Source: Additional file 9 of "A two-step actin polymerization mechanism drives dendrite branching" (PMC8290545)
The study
The authors film dendrites of the PVD sensory neuron growing in living, levamisole-treated C. elegans larvae at the third larval stage (L3), and compare wild-type worms with worms altered in proteins that regulate actin. One of these is UNC-34, the worm Ena/VASP protein, an actin elongation factor.

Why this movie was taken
It is part of a rescue experiment. The worm is an unc-34 null mutant carrying a transgene that makes UNC-34 without its EVH1 domain, fused to GFP (UNC-34ΔEVH:GFP), in PVD. A companion movie uses full-length UNC-34:GFP. Dendrite shape is shown by membrane-bound myristoylated GFP in PVD, displayed in grey; as both proteins carry GFP, brightness should not be read as UNC-34 location. Single panel, cropped to example branches. Each frame is a maximum projection of a confocal stack (12 planes, 0.75 µm apart), every 90 s; the printed clock runs from 00:00 to 54:00 (min:s). Scale bar 5 µm. Yellow asterisks are the authors' marks beside sites of interest.

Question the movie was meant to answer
How do dendrite branches and their tips change in shape and length over time when UNC-34 lacks its EVH1 domain?

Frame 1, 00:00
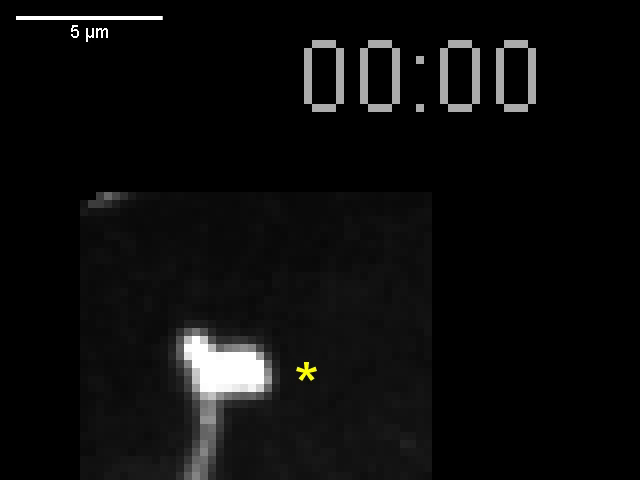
PVD is a sensory neuron whose dendrites spread between the worm's epidermis and body-wall muscle, branching in successive orders into candelabra-like "menorahs" through L3. In other work, the receptor DMA-1 reads a SAX-7/MNR-1/LECT-2 guidance complex on the epidermis and, with HPO-30, recruits actin regulators such as TIAM-1 and the WAVE complex. Arp2/3 downstream of WAVE builds branched actin, while Ena/VASP proteins like UNC-34 extend filaments at their barbed ends, favouring long, thin protrusions. The EVH1 domain docks Ena/VASP to proline-rich partners; the remaining EVH2 region binds actin and forms tetramers. This unc-34 null neuron therefore tests whether UNC-34 can shape and lengthen branches without EVH1 docking.

At the start, the dendrite has a slender shaft that ends in a swollen head roughly 3 µm across, with a short nub on one side and a broad, blunt lobe on the other, beside the asterisk. The head has probably begun to spread sideways, as a secondary branch does when it turns to form tertiary branches, but no thin filopodium projects from it. Its saturated signal may exaggerate its width, and likely reflects piled-up membrane. One frame cannot show whether the lobe is advancing, stalled or retracting.

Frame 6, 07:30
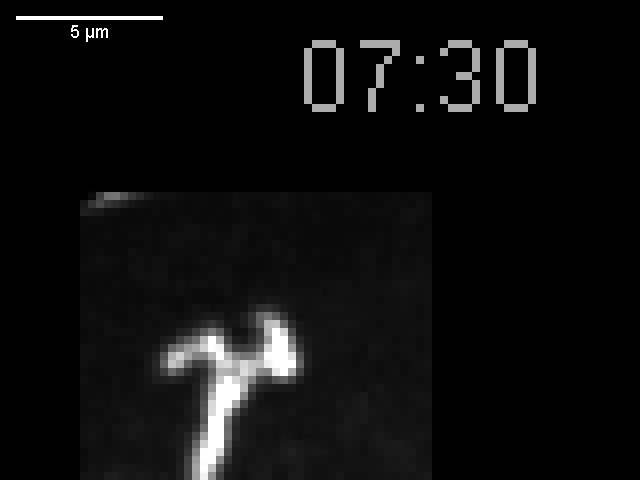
The dendrite resolves its swollen head into two arms, so the early lobe was neither stalled nor retracting. Within 90 s the head had split into two lobes. The one on the nub side then drew out into a slender, bent side arm that gained about 1 µm, reaching roughly 2.5 µm from the fork, while the asterisked lobe stayed bulbous on a narrower neck and advanced only about 0.6 µm. Between 04:30 and 06:00 that lobe abruptly became a forked tip, and its longer prong now rises almost at right angles to the arm, with only a blunt heel opposite.

A broad swelling that later forks would fit branched, Arp2/3-type actin pushing the membrane, with only limited bundling into a thin protrusion. That is a guess, since actin is not labelled and the truncated UNC-34 may still elongate filaments through EVH2. The shaft also thickened, with a bright patch appearing low down first and later beneath the fork. Membrane or cytoplasm is probably moving along it, but whether it supplies the tip or drains the head is unclear.

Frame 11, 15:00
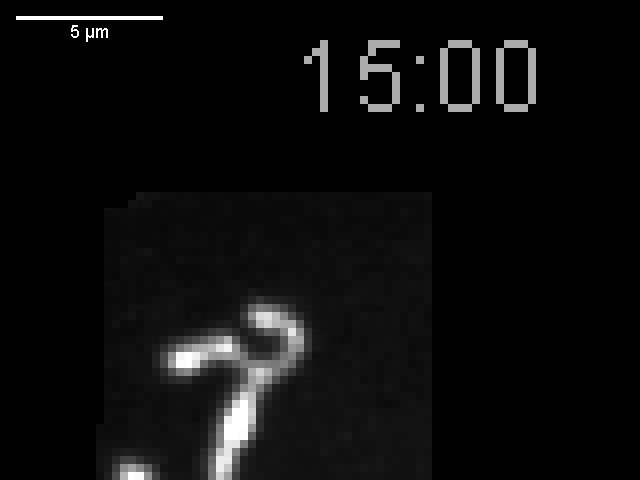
The dendrite now lengthens one arm while curling the other. The asterisked arm loses its heel, so the earlier fork settles into a single process. By 09:00 its tip has curled back toward the sister arm, and this hook then gains no reach. The opposite arm swells into a bulb at its tip by 10:30 and lengthens as it does so, from about 2.4 to 2.9 µm within that 90 s and to 3.2 µm by 15:00. Neither arm shows a fine filopodium, so here a broad, blunt tip can still advance. Slow advance with a wide tip would fit branched actin with little bundling, but that link to missing EVH1 docking is a guess and needs the full-length rescue for comparison.

The hook is thick at 10:30 and 12:00, then thins along its bend while a swelling beneath the fork enlarges and extends down the shaft. Membrane or cytoplasm has probably shifted out of the arm, although tilt or depth could alter brightness. Another PVD process grows up beside the shaft: its tip is barely at the crop edge at 09:00 and about 0.6 µm nearer the fork's level by 12:00, a change that drift of this arbor does not explain.

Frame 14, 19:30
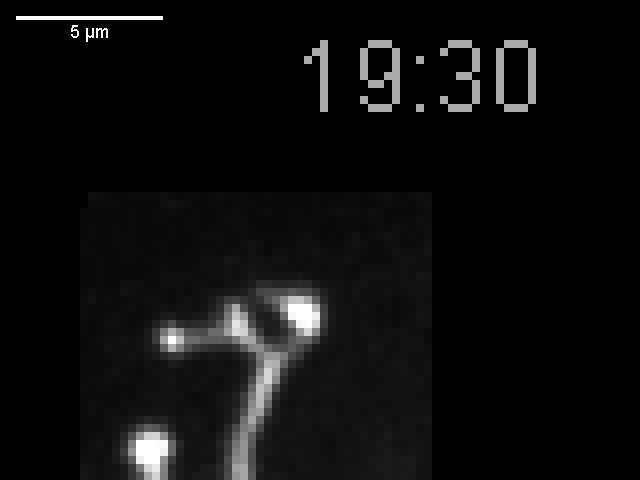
The dendrite redistributes material between its arms, keeps lengthening the arm opposite the hook, and starts a new side bud. That arm loses the bulk of its tip bulb by 16:30, just as its bend swells, yet it reaches from about 3.2 to 4.0 µm by 19:30. Its tip therefore advances while it empties. The bend's swelling comes within a few tenths of a micrometre of the hook's tip at 16:30, then shrinks and narrows into a pointed nub about 1 µm tall, which could be an early quaternary branch or only a transient bud. Its sequence, broad first and then pointed, resembles the earlier fork and would fit a local actin patch that later narrows.

Meanwhile the shaft swelling dissipates, the fork brightens at 16:30, and the hook's bend fills progressively until it bulges at 19:30, while its tip becomes faint. Material has thus probably returned to the arms, so flow along the dendrite looks bidirectional. In the hook, bulk accumulates at a bend rather than the tip, and the tip does not extend. The neighbouring process, with a swollen head, advances about 0.7 µm relative to the fork.

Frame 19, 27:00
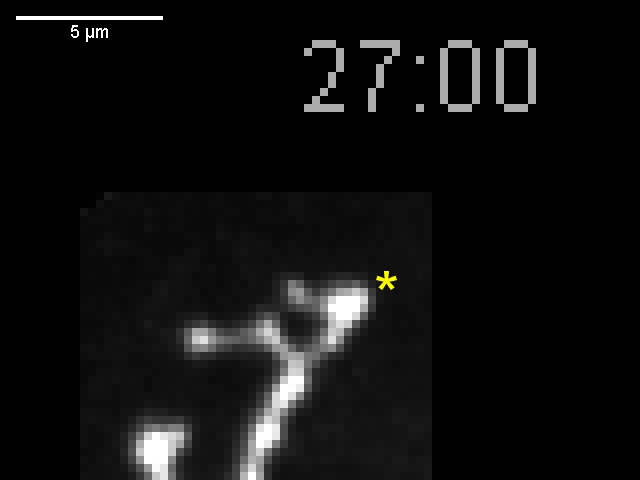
The dendrite now turns the hook's bend into a new growth site, pushing out beside the asterisk while the old curled tip is left as a faint side process. Material first spreads along the hook, which is an evenly thin arc at 22:30. The bend then refills by 24:00, and its outer corner advances about 1 µm from the fork, mostly after that, as the stretch behind it narrows. Growth has changed direction instead of extending the existing tip, producing another broad lobe with no thin filopodium. Local branched actin pushing the flank is a plausible cause, but unproven.

The shaft brightens through 22:30, then dims as the bend fills, favouring a pulse delivered outward; by 27:00 it is beaded again. The opposite arm keeps its length, and its pointed nub shrinks to a low corner, so the possible quaternary branch now looks like a transient bud. The neighbouring head shows a small lobe toward this shaft at 27:00, too recent to call a branch.

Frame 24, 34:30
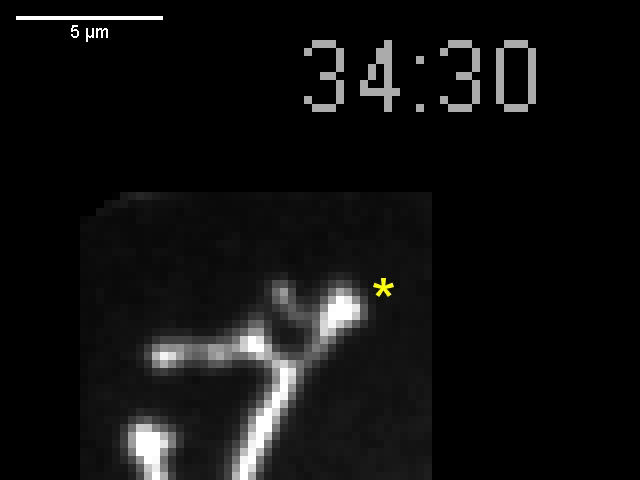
The dendrite now gains length in the arm opposite the asterisk, while the new lobe beside the asterisk stalls. That lobe narrows and rounds up again but reaches no farther from the fork, and the old curled tip persists as a thin process after fading midway. In the opposite arm, the bend swells by 30:00, a bright mass occupies the outer arm at 31:30, and it resolves into beads, one at the tip, by 33:00. Over that time the arm extends roughly 0.6 µm past the bend, so membrane or cytoplasm passing outward probably supplies this growth, although timing alone cannot show cause. Its tip stays blunt.

The bend's nub rises again to a short spike by 33:00 and is low at 34:30: the same site buds repeatedly without a lasting branch. The neighbouring head widens to about 2.4 µm, then loses its lobe within 90 s. Protrusions thus start readily but are poorly stabilised; whether missing EVH1 docking is responsible needs the full-length rescue.

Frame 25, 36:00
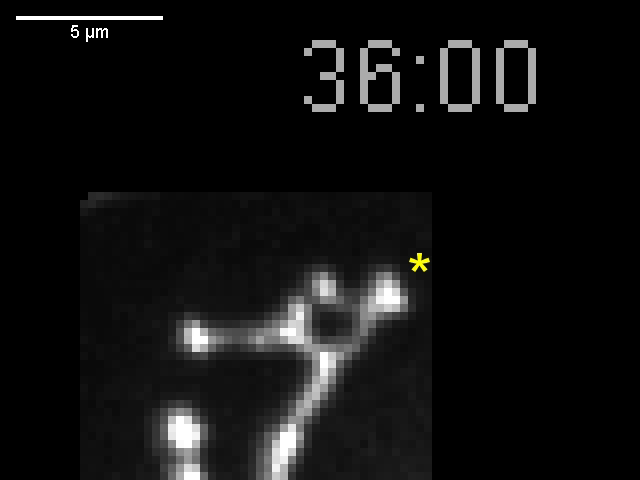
The dendrite raises a bud at the bend of the arm opposite the asterisk for a third time, and this bud points toward the old curled tip of its sister arm. The bend's low corner becomes a bright, short spike about 1 µm tall as the curled tip also brightens, so the two ends nearly close a ring, with a dim gap still between them. In other work, sister PVD dendrites usually retract on contact through UNC-6/netrin, UNC-40 and UNC-5, and UNC-34 itself is needed: in unc-34 mutants tertiary branches overgrow one another (PMC6605669). Whether UNC-34 without EVH1 supports that response is unknown, and contact is not resolved here, so whether this spike will be repelled is open.

Elsewhere the neuron mostly shifts material. The asterisked lobe becomes smaller and dimmer without changing its reach, and the opposite arm's tip condenses into a bulb with at most marginal gain. The shaft, evenly full at 34:30, thins midway between bright patches below and under the fork, suggesting that membrane or cytoplasm moves in pulses. Re-budding supports a persistent initiation site, probably local actin assembly, with poor stabilisation so far.

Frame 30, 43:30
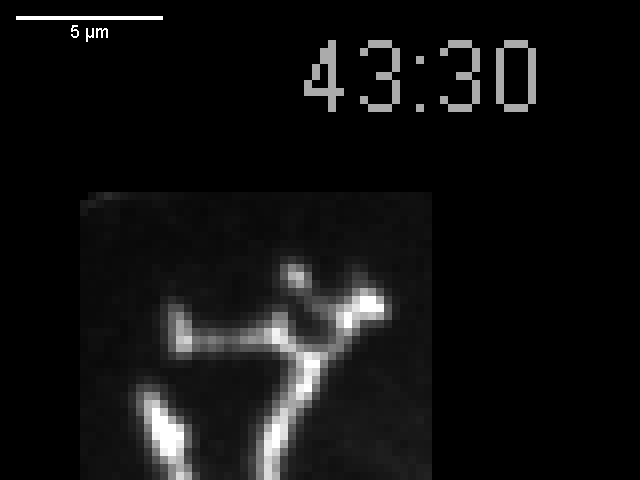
The dendrite begins a right-angled process at the far tip of the arm opposite the asterisk, changing direction without extending the arm. After its bulb disperses by 37:30, that tip stays blunt until about 42:00, then sends up a process about 1 µm tall within roughly 90 s. It could be an early quaternary branch, but one frame of clear growth cannot show whether it will last.

The bend's spike shrinks to a low nub while the curled tip draws away and its process straightens, opening the near-ring. Self-avoidance could do this, but no contact was resolved, this site's buds have collapsed before while well clear of the curled tip, and the response may be impaired here because it normally needs UNC-34. The asterisked lobe repeatedly forks and rounds up with no net gain, so initiation still outpaces stabilisation.

A low shaft swelling spreads as the fork fills, favouring an outward pulse. The neighbouring head tapers and extends about 0.8 µm relative to the fork, so blunt tips here can narrow and advance without UNC-34's EVH1 domain.

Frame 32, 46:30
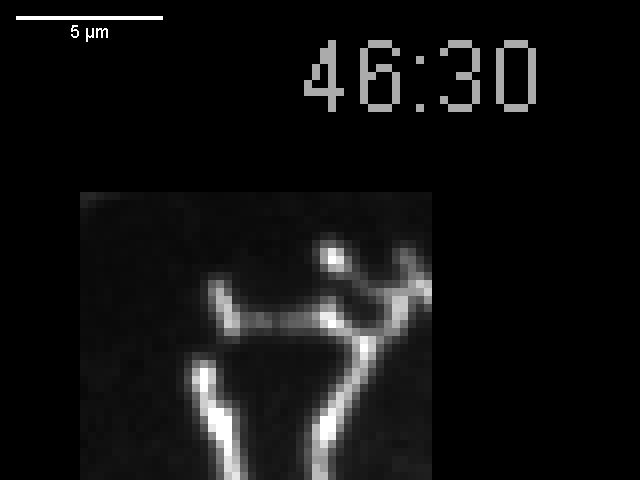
The dendrite keeps the right-angled process at the end of the arm opposite the asterisk, making an early quaternary branch more likely. It remains roughly 1.2–1.5 µm long through 46:30, leaning slightly outward, while the arm behind it dims. Continued membrane accumulation along that arm is therefore not needed to hold the process in place. Its reach barely changes, so it has persisted more than grown.

The asterisked lobe spreads into another fork. Its outer prong advances only about 0.3 µm by 45:00 as a faint side spike fills in, and the spike is still there at 46:30, when the crop cuts off the outer prong. The bright mass in this arm thins between 45:00 and 46:30, probably as material is redistributed. The old curled process brightens into a bulb on a thin neck but gains little length.

The neighbouring process advances about 0.5 µm relative to the fork, narrowing its gap to the opposite arm. No contact is visible, so self-avoidance between them remains untested.

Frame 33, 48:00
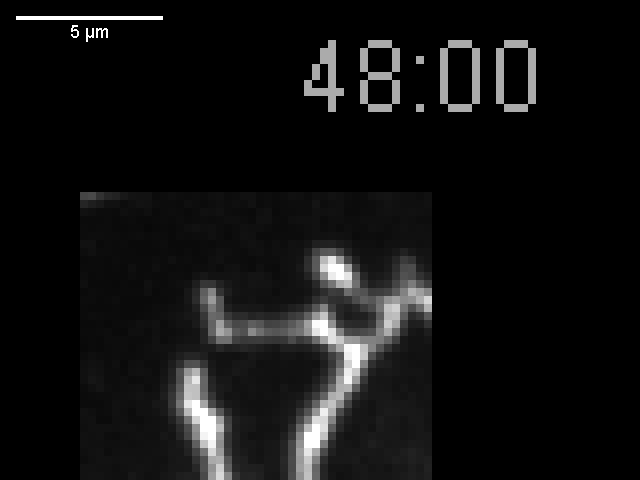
The dendrite holds its branch layout while shifting material within it, with no measurable lengthening except possibly beside the asterisked site. Once drift of the whole arbor is discounted, the right-angled process keeps its length and place for another 90 s, although it and the arm feeding it grow dimmer and thinner. It has now survived several minutes, longer than the bend's buds usually lasted, which favours an early quaternary branch held by some stable cytoskeleton or adhesion; neither is visible here.

Membrane instead gathers elsewhere: the upper shaft, the bend and the bulb on the old curled process all fill, the bulb thickening back toward its neck without its tip advancing. Filling a tip is thus not enough to extend it. The asterisked arm's side spike fades, and the outer prong may have advanced, but the crop still cuts it off. The neighbouring process stops gaining reach and its tip dims, leaving the gap to this arm unchanged.

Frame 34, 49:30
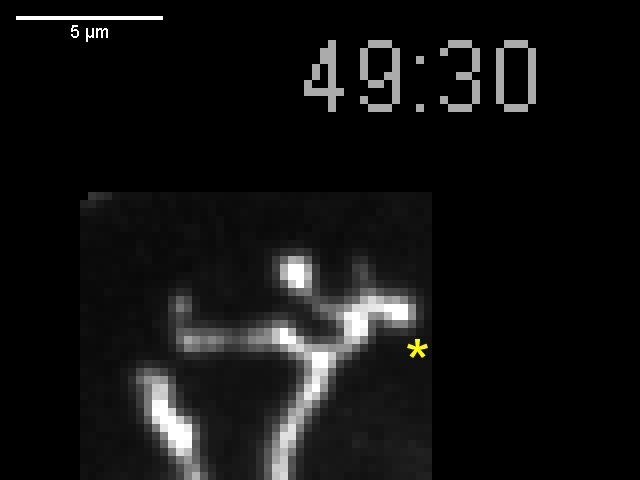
The dendrite fills the asterisked arm and carries its outer prong as a broad, blunt process, while the rest of the arbor keeps its layout. The prong's whole end is now visible, roughly 3.5 µm sideways from the fork. Because the crop hid that end at 48:00, how much grew in this interval is unknown, but the arm now reaches about 0.3 µm farther than during its long stall, a small gain. The low shaft patch dims as the arm brightens, again favouring an outward pulse. The arm's faint side spike persists without lengthening, so it has not collapsed.

The bulb on the old curled process condenses into a compact ball as its neck clears and thins, while its tip moves very little. That looks like membrane or cytoplasm gathering at a tip that is not advancing. Opposite, the bend's nub flattens again, whereas the right-angled process keeps its place and length despite dimming further, which strengthens its case as an early quaternary branch. The neighbouring process remains stalled, with its gap unchanged.

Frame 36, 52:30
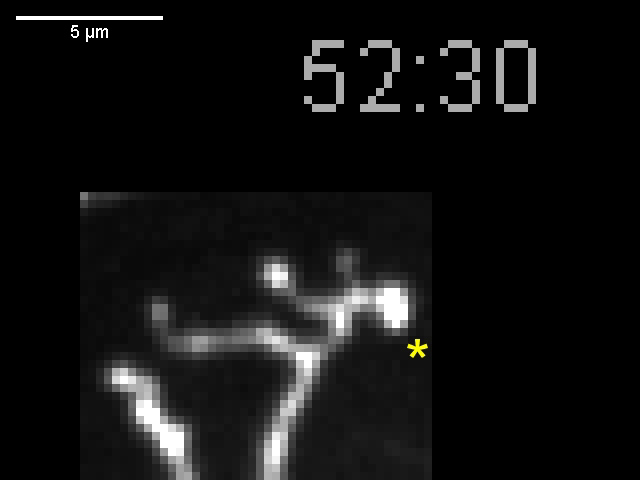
The dendrite moves material into the tip of the asterisked arm, which rounds up instead of extending. Its bend dims by 51:00 as the end of the outer prong brightens, and by 52:30 the end is a bulb on a narrower, dimmer stretch, with about 0.2 µm of added reach at most. This again separates filling from lengthening and would fit actin that widens a tip without bundling into a straight protrusion.

The neighbouring process resumes growth. By 51:00 its stalled tip has refilled and already pushed about 0.6 µm sideways, away from this arbor, once drift is discounted; by 52:30 the turn is sharper, with little further gain. That may be a secondary branch turning to form a tertiary one. Self-avoidance is a weaker alternative, since no contact is visible and, in other work, that response needs UNC-34 (PMC6605669).

The right-angled process dims, then regains a bright tip, leaning farther outward at similar length, so it still looks like an early quaternary branch. The asterisked arm's side spike also persists, its end now a faint knob, while the old curled bulb loses material without moving its tip.

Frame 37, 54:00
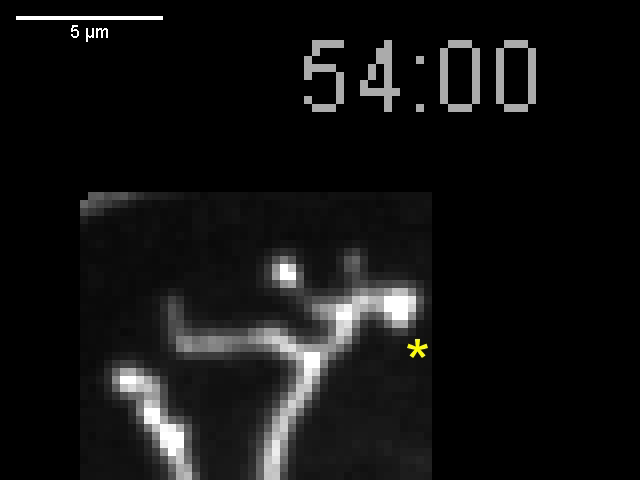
The dendrite ends the movie holding its layout, with small shifts of material and no clear lengthening. After drift is discounted, the asterisked arm's bulb stays blunt and its side spike stays short and faint. The old curled process keeps its compact bulb as the neck dims further, so filling again does not advance the tip. The right-angled process loses its bright tip and stands straighter at similar length, while its arm may shorten slightly. Having lasted more than 10 minutes, it remains the best candidate for a quaternary branch. The neighbouring process keeps its sideways turn without extending it, leaving tertiary branching or self-avoidance undecided.

Over 54 minutes this neuron started many protrusions, and most side buds stayed short or collapsed, but its two main arms did grow: to about 5 µm opposite the asterisk, nearly all of it by 36:00, and to about 4 µm on the asterisked side. UNC-34 without EVH1 therefore blocks neither initiation nor slow arm growth here. What is missing is a long, thin process; weak filament elongation or bundling at tips could explain that, but one neuron cannot establish it.

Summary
PVD builds its menorah as a membrane tube whose actin-driven tips swell, turn, fork and retract, presumably guided by epidermal ligands through DMA-1. Actin itself is unlabelled here. At 00:00 the dendrite ends in a broad head, which resolves into two arms by 07:30. The asterisked arm curls into a hook by about 09:00. From 24:00 to 27:00 its bend, rather than its tip, becomes the new growth site, and the old tip remains as a side process. The opposite arm lengthens in steps behind a blunt tip, from about 2.5 µm at 07:30 to 4.0 µm at 19:30 and 5.0 µm at 36:00, then stops gaining. It sends up a right-angled process between 42:00 and 43:30 that lasts to 54:00, a likely early quaternary branch. The asterisked arm stalls near 3.4 µm from the fork, forks repeatedly, then carries a blunt prong to about 4 µm by 51:00. The neighbouring process advances through most of the movie and turns sideways by 51:00. Throughout, membrane or cytoplasm probably moves in pulses between shaft, bends and tips.

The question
Without UNC-34's EVH1 domain, this neuron still starts protrusions and forks, and both arms lengthen, by about 3.5 µm and 2 µm over the movie, in steps separated by stalls. What it lacks is a long, thin process: tips are bulbous, broad or forked (00:00, 19:30, 36:00, 54:00), several buds collapse, and the best new side process stays near 1.5 µm. In the full-length rescue movie, swellings give off thin processes, and one grows from about 1.3 to 5 µm in 24 minutes, gaining over 1 µm in a single 90 s step; a wild-type process reaches a similar length. The unc-34 null movie instead shows broad swellings without filopodia, much like this one; the authors' asterisks mark such swellings there and probably here. The truncated protein thus does not appear to restore filopodia. In a separate movie of UNC-34ΔEVH:GFP, a growing broad tip shows no consistent enrichment of the protein, so failure to reach tips is a plausible cause. Elsewhere the EVH1 domain targets Ena/VASP and also binds the WAVE-complex subunit Abi (PMC4165403). These are single examples, so more animals are needed.

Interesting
1. The bend of the arm opposite the asterisk buds repeatedly (19:30, 33:00, 36:00, 48:00) yet keeps no branch. Wild-type PVD also adds and retracts branches in L3, and contact with SAX-7 reduces retraction (PMC13246438), so re-budding need not be a mutant trait. Here the site may nucleate actin without being stabilised. Confidence in the repetition is high, in the cause low. Image an actin reporter with DMA-1 or WAVE, and compare bud lifetimes with wild type.

2. Filling and extension are often uncoupled: bulbs form on the old curled tip (48:00–54:00) and the asterisked arm (52:30) with almost no advance, and the opposite arm advances while its tip empties (15:00–19:30). Yet filling accompanies growth of that arm at 10:30 and 30:00–33:00. Membrane supply alone probably does not set growth. Confidence is moderate to low, because focus and saturation affect brightness. Co-image a cytosolic marker and vesicles at faster intervals, and photobleach the shaft.

3. The neighbouring process turns away from this arbor by 51:00 without visible contact. It could be forming a tertiary branch or avoiding its sister, but self-avoidance in PVD requires UNC-34 (PMC6605669). Confidence in the turn is high, in avoidance low. Film menorahs that meet, and test whether UNC-34 without EVH1 restores retraction on contact.

